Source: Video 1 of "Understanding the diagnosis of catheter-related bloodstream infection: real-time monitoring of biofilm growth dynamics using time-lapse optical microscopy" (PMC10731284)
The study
The authors grow biofilms of five microbes that commonly cause catheter infections (one yeast, four bacteria) on small silicon disks pretreated with poly-L-lysine, film them live, and compare biofilm thickness and cell dispersal between species.

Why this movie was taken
It appears to be the Candida albicans (ATCC14053) recording; the file has no descriptive caption, so this is inferred from file order, the 50 µm scale bar and cell shape. There is no dye or fluorescent marker: it is grey-scale transmitted-light imaging with a 63x glycerol objective, single panel, at 37°C. The paper uses the terms yeast and hyphae for this species. The dark horizontal band is probably the disk edge, but it is not labelled. Recording began after 1 h of incubation with shaking; the stated rate for this species is one frame per 1.5 min, with monitoring for up to 17 h. No clock is printed, and the portion covered and the interval between movie frames are uncertain. Scale bar 50 µm.

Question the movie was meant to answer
How do the cells and biofilm on the disk behave over time?

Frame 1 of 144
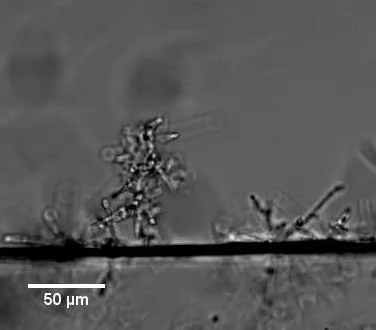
Candida albicans, the probable species here, is starting a biofilm on the disk, and its cells are already in mixed forms. The fungus switches between budding, oval yeast and hyphae, which are tubes that lengthen at their tips by adding new wall and membrane delivered by secretory vesicles. In other work, warmth near 37°C together with serum, neutral pH or other cues drives this switch. Hyphae then display adhesins such as Als3 and Hwp1 that bind cells to surfaces and each other, and matrix later embeds the community. Poly-L-lysine, being positively charged, probably helps the negatively charged walls attach at first.

The disk, probably the dark band seen edge-on, carries patchy colonization. A clump of oval cells and short filaments reaches about 80 µm into the medium, held by a few cells at its base; it probably settled as an aggregate formed during the shaking hour or earlier, since so tall a stack is hard to explain by an hour's growth. Elsewhere, separate filaments rise from the surface, one about 45 µm long, with open medium between them. Unlabelled contrast cannot reveal matrix or viability. The movie will test whether tip growth and budding fill these gaps and thicken the layer, and whether cells disperse.

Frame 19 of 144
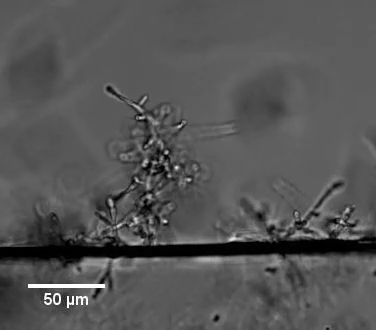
The Candida aggregate is extending farther from the disk and loosening its outline, mostly by repositioning of flexible chains of cells. A branched filament now projects from its crown, taking its reach to roughly 100 µm. Only a blurred patch marked this spot before the filament appeared from one picture to the next, so much of its length probably swung into focus. Its short side branch then looks longer, consistent with polarized growth. The whole stack also leans sideways yet keeps its foothold; medium flow or pushing by growing cells could cause the lean. Each picture is held for two or three frames, so such jumps may have been gradual.

True growth shows where cells stay fixed. A bud swells steadily from the round cell at the foot of the long oblique filament, whose own tip barely advances. On the disk side of the edge, seen through it or mirrored in it, a forked hypha lengthens while its base stays still: its shorter arm goes from a stub of about 4 µm to roughly 10 µm. A flat filament on the other side of the aggregate disappears and a forked one blurs; both may have tilted out of focus, so neither demonstrates dispersal. Wide gaps persist.

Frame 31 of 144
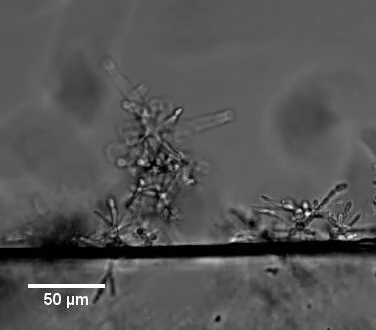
The Candida biofilm is being rearranged faster than it can grow. Beneath the tall aggregate, the column of cells reaching the disk persists until late in the interval, then gives way to a gap, leaving a few cells behind. A slanting strand still runs from the aggregate to a star-shaped cluster on the disk, so it remains tethered on that side. This weakens my earlier claim that its surface attachments are holding: it may be partial detachment, but not yet dispersal. Its crown filament now reaches nearly 120 µm from the disk, but mostly because it is carried outward and tilts out of focus, with little clear lengthening.

Beside the oblique filament, a blurred hypha sharpens and swings down toward the disk, then a cluster of rounded cells and filaments appears around it from one picture to the next. A branched group probably pivoted or settled into view; budding could hardly build so many cells at once. The oblique filament's tip has hardly advanced. Growth continues more slowly alongside: the bud at its foot reaches about 5 µm, and the shorter arm of the forked hypha about 13 µm. Local crowding therefore reflects mostly moving, possibly adhering cells, with real budding and tip extension underneath.

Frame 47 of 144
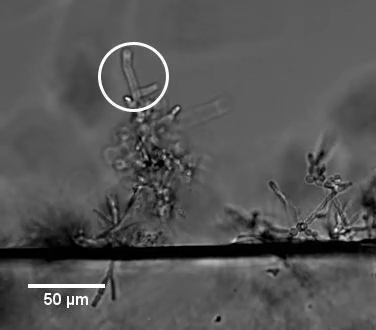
The Candida cells remain loosely coupled to the disk, and movement still outpaces growth. The budding cluster that landed beside the oblique filament lifts away from its base and is carried outward, coming to rest near the filament's tip about 40 µm above the disk, with blurred hyphae beyond. The filament has not clearly lengthened, so it acts as a strut that catches the group, probably through cell–cell adhesion. Medium flow may be the force, since a large unfocused mass nearby drifts the same way. As the group leaves, a hypha, probably the one that swung down earlier, stands upright again. The layer here is now thicker mostly by rearrangement.

The slanting tether between the tall aggregate and the star-shaped cluster on the disk sharpens, confirming that link. The aggregate's circled crown filament, with its side branch, turns upright and sharpens, taking its reach to nearly 130 µm, but its own length barely changes.

The forked hypha keeps extending, its shorter arm reaching about 16 µm. If pictures are 1.5 min apart, that arm has grown near 0.4 µm/min since the start, close to the 0.35–0.37 µm/min measured for Candida filaments elsewhere (PMC8546852). Dispersal is not yet shown.

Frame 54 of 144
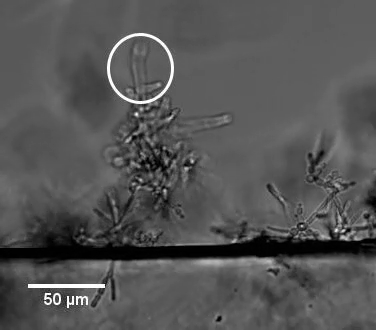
The tall Candida aggregate is turning as one connected body, so its cells hold each other more firmly than they hold the disk. Its crown filament swings over while the long hypha beside it drops and sharpens, and the bright, end-on cell at the crown's base becomes a short sideways stub. These matching shifts fit rotation, partly out of the focal plane, rather than new branching. The reach rises only slightly, to about 135 µm, mostly through this repositioning. The oblique tether still joins the aggregate to cells on the disk and probably acts as a pivot, which argues against dispersal so far.

At the foot of the two oblique filaments, the round cell's bud, blurred for a short time, comes back as a small upright chain: it now carries a smaller cell on its own tip, and a tiny bud sits at its side. The place matches the bud that swelled there earlier, so this is budding on a stable parent, with only the brief fading due to focus. A neighbouring cluster settles toward the disk. The group caught beside the long filament stays put, so that contact is holding.

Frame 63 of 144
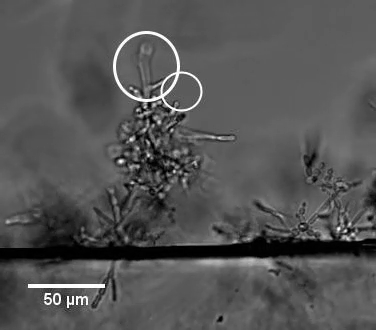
The Candida aggregate is still turning slowly as one connected body, while its overall reach stays near 135 µm. Its long side hypha swings from pointing slightly outward to slightly toward the disk and narrows into a sharp tube. Rounded cells across the aggregate sharpen as the tether and the cells hanging beneath it blur, so much of the change is probably tilt or focus rather than new cells. The crown filament barely lengthens. Its side branch may have extended a little, but the newly circled area beside it shows no clearly released cell, so neither growth nor dispersal is established there.

On the disk, the shorter oblique filament tips steadily toward the surface while staying attached at its base. The nearby upright chain keeps budding: its end cell and side bud both enlarge in place. The shorter arm of the forked hypha, by contrast, has stopped near 17 µm although it stays sharp, so tips only micrometres apart are in different growth states. Small rounded projections become clearer on the group caught by the long filament; budding or refocusing could produce these. That group stays attached. At the opposite side, a hypha gradually sharpens beside a dense blurred patch, probably moving into focus.

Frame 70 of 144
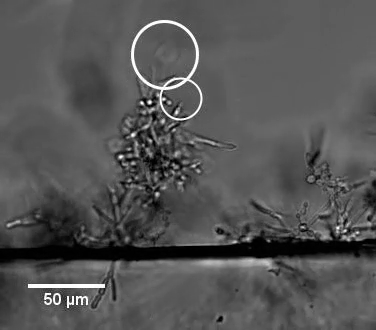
The Candida aggregate's crown is working loose at its foot, and it shows the first plausible, though unproven, sign of cell release. The body's cells shift by only 1–3 µm, but the crown filament's tip swings about 14 µm sideways while fading and becoming a ring, as a tube does when it points along the line of view. It therefore pivots on its own base more than the body turns, so its loss from view does not show detachment or death. The side hypha likewise dips farther toward the disk.

A small knot of rounded cells appears at the crown's shoulder, inside the smaller circle, in a single picture late in the interval and is then gone, leaving a short pointed cell. Budding could hardly build and remove it that quickly. It may be a loosely held group that broke away, drifting cells that touched briefly, or attached cells swinging through focus; no departing cells can be followed, so dispersal remains unconfirmed. The tether is less distinct, but the aggregate holds its position.

On the disk, the upright chain's side bud swells in place into a round cell, so budding there continues. A round cell also sharpens on the caught group, by budding or focus.

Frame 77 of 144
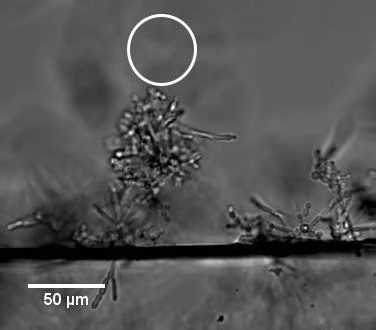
The Candida aggregate has probably shed part of its crown, the strongest sign of dispersal so far. The branched crown filament first comes back sharp, roughly 25–30 µm long with its forked tip, which supports my reading that its earlier fading was tilt. Then the filament, the short pointed cell at its foot and the small rounded cells beside it vanish together in one step. The cells just below and the side hypha barely move, so whole-body tilt no longer explains the loss, and the aggregate's reach drops from about 130 to 103 µm. The piece cannot be followed away, so a local swing out of focus remains possible.

Medium flow probably broke a weak cell–cell contact at its base. In other work, dispersed Candida cells are mostly yeast budded from hyphae; this looks more like fragmentation.

On the disk, a cluster rises abruptly to about 20 µm beside the shorter oblique filament, too quickly for budding. The caught group pivots, exposing two diverging hyphae, but stays attached.

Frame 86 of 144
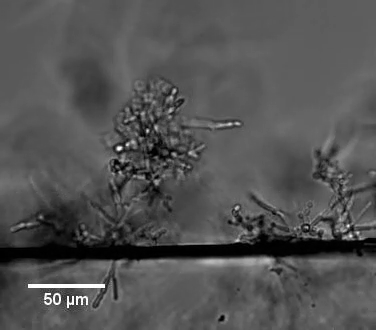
The Candida aggregate holds together after its probable loss of crown cells and rises slowly as one body. It moves outward by about a micrometre from one picture to the next, a steady lift of roughly 3–5 µm across all its parts, taking its reach from about 103 to 110 µm. Its side hypha swings from dipping toward the disk to nearly level and blurs at its base, with little change in length, so the gain is movement, not growth of that hypha. So even a lift, while the disk and its cells stay in place, suggests slow bending or lengthening of the stalk more than a sudden push by flow, though the cause is not visible; the strands beneath still seem to link it to the disk. The crown filament does not return, which strengthens the case for fragmentation, though a lasting swing out of focus is not excluded.

On the disk, the upright chain and caught group stay attached. Beside that group, a dark unfocused mass clears late and thin hyphae become visible. The mass probably moved away or changed depth, revealing existing filaments; its fate is unknown, so this is not evidence of dispersal.

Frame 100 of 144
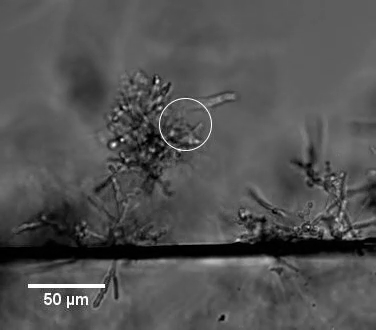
The Candida aggregate keeps rising and rotating as one connected body, with no clear cell loss yet. Its movement is slow and continuous, roughly a micrometre per picture: it rolls away from its side hypha by some 4–6 µm while lifting, and the flank toward the side hypha lifts most. Its reach therefore goes only from about 110 to 114 µm. The side hypha swings from nearly level to pointing outward, its tip rising roughly 17 µm, and its base blurs, so its shorter look is probably tilt. Cells under the aggregate drop from focus while stalk filaments sharpen, still linking it to the disk. Such even turning fits a flexible stalk that bends or is slowly pushed by growing filaments; a weak steady flow could do the same.

The circled flank contains a short projecting hypha that fades as its neighbours change focus. A piece may be loosening there, but none is seen leaving.

The caught group also pivots: its two hyphae turn upright while its base holds, with reach staying near 80–90 µm. The upright chain blurs and then returns, and it and the shorter oblique filament stay in place, so reorientation accounts for most of the change in thickness here.

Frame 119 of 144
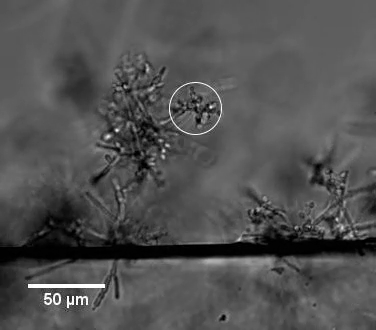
The Candida aggregate is swinging a group of rounded, yeast-like cells away from its flank, probably the start of a break but not yet a release. In the circled area the short hypha that had faded returns sharp and longer, so that fading was focus. Rounded cells then become clear beside it over several pictures, probably turning into focus, and late on the group, about 30 µm across, shifts about 11 µm outward. A thin filament still seems to join it to the aggregate. In other work, yeast budded from hyphae are the main dispersing form (PMC6106089); these could be such cells, but their origin was not seen.

Before that, the aggregate turns and stands taller, its reach going from about 114 to 125 µm, with one quick shift as its side hypha fades. The group swings out only afterwards, while the body moves by a micrometre or less, so its own link is bending rather than being carried by the turn. The stalk still holds.

On the disk, rounded cells beside the shorter oblique filament sharpen, then shift together. The round cell at the filaments' foot puts out another small bud, and a thin extension starts from the forked hypha's longer arm. The caught group's upright hyphae blur and lose height, but its base stays attached.

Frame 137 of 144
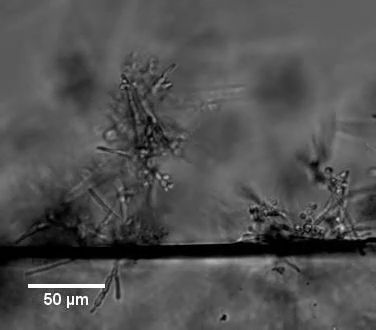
The Candida aggregate has very probably shed the rounded, yeast-like cells from its flank, the best-supported dispersal event so far. The group vanishes between two successive pictures while the body beside it barely moves, leaving a thin hypha ending in a small bright tip. The weak point was therefore probably where the cells joined that hypha, as with budded yeast letting go, although their budding was never seen. In the same picture a blurred mass of similar size appears just beyond the spot and drifts outward by nearly 40 µm, slowing as it goes. It is probably the released group out of focus, but the passage from sharp to blurred was not caught, so a swing in depth on an unseen filament remains possible. The bare hypha stays, then blurs.

The aggregate sinks by about 5 µm, then turns quickly, exposing long inner hyphae, its side hypha and rounded cells hanging beneath. Its reach ends near 125 µm. The old stalk link blurs while another strand shows below the hanging cells, so anchorage probably persists.

On the disk, attached groups hold; a rounded cell sharpens on the caught group, by budding or refocusing. The thin tip of the forked hypha extends farther, a growth restart after a long pause.

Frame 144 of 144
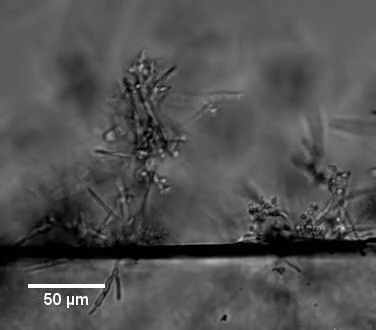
The Candida aggregate ends the movie still anchored, and its probable loss of flank cells still stands. The blurred mass that appeared when the flank group vanished remains separate and out of focus, farther into the medium. Nearer the flank, the hypha left behind sharpens again and shows a small knot of rounded cells at its end, about 25 µm out. The knot is roughly 9 µm across, much smaller than the lost group of about 30 µm, so it is probably a few cells left at the tip, turned into view or newly budded, and not the group returning. A nearby level hypha sharpens at much the same time, so both probably moved in depth.

The crown cells also sharpen while reach stays near 125 µm, and a stalk filament becomes clear between the hanging cells and the disk, supporting continued attachment. On the disk, rounded cells beside the shorter oblique filament resolve better; the caught group shifts in the last picture but stays attached.

Overall, the biofilm remains patchy and firmly held between cells but loosely coupled to the disk. Reorientation makes most of the visible thickness change, while fixed cells show real budding and tip growth. Dispersal is probable at the flank and possible at the crown, though no piece was followed away.

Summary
Candida, the probable species, builds on the disk a community of rounded yeast-like cells and hyphae. In other work, hyphae lengthen at their tips, bud off yeast, and use adhesins to bind each other and surfaces. Times are frame numbers because the interval is uncertain; the 144 frames hold 64 different pictures, so jumps between pictures are not necessarily abrupt.

At frame 1 a clump already reached about 80 µm above patchily colonized disk. It extended to about 120 µm by frame 31, as the cell column beneath it gave way, and to 135 µm by frames 54–63, mainly through lifting and turning on a slanting tether. By frame 77 its branched crown filament vanished and reach fell to 103 µm. It then rose slowly. Its flank swung out a rounded group by frame 119, which was gone in the next picture. The clump ended near 125 µm, apparently still anchored. Meanwhile a forked hypha at the disk edge grew, and a fixed round cell budded repeatedly. Open gaps remained.

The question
The movie answers partly. It shows well that the biofilm is patchy, that cells hold each other more firmly than they hold the disk, and that clumps pivot, lift and resettle. Reach rose from about 80 to 125 µm, but not steadily, and reorientation explains most of it. Growth is real but smaller in scale: one arm of the forked hypha lengthened by about 12 µm between frames 1 and 47, then stopped. At 1.5 min per picture that is near 0.4 µm/min, matching 0.35–0.37 µm/min reported for Candida filaments (PMC8546852), so the clip may cover about an hour and a half.

Dispersal is suggested by the crown loss between frames 75 and 77 and, more strongly, by the flank loss between frames 119 and 121, when a blurred mass of similar size appeared and drifted nearly 40 µm away. The small knot near the flank at frame 144 sits on the hypha left behind and is much smaller than the lost group. Circles drawn at these sites probably mark the authors' candidate events. No piece was followed in focus, so dispersal is probable at the flank, possible at the crown.

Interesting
1. The tall clump rises and turns almost continuously on a thin stalk (frames 77–112), about a micrometre per picture, with a few quicker shifts (112–114, 126–128). Its anchorage could be a flexible hinge, slowly pushed by growing filaments, whose failure releases whole aggregates, a possible embolic risk. I am fairly sure of the movement, unsure of its cause. Controlled flow, three-dimensional imaging and adhesin mutants (*als3*, *hwp1*) would test it.

2. A round cell at the foot of two filaments buds in place (frames 6–29), its daughter carries further buds by frames 49–77, and another bud follows near frame 107. Such fixed yeast-like cells could fill gaps or supply dispersing cells. Confidence in the budding is high, in its later role low. Lineage tracking with a wall stain and a yeast-stage reporter would test the role.

3. The long oblique filament barely lengthened through frame 47 while a hypha nearby grew about 12 µm, and drifting cells were caught on it. Arrested hyphae could act as scaffolds. The forked hypha also paused and later restarted with a thinner tip (about frame 112 on), so arrest may be reversible. I am fairly sure of the capture, moderately sure of the arrest, since tilt can hide length. A polarity marker imaged in three dimensions, and added labelled cells, would test both.

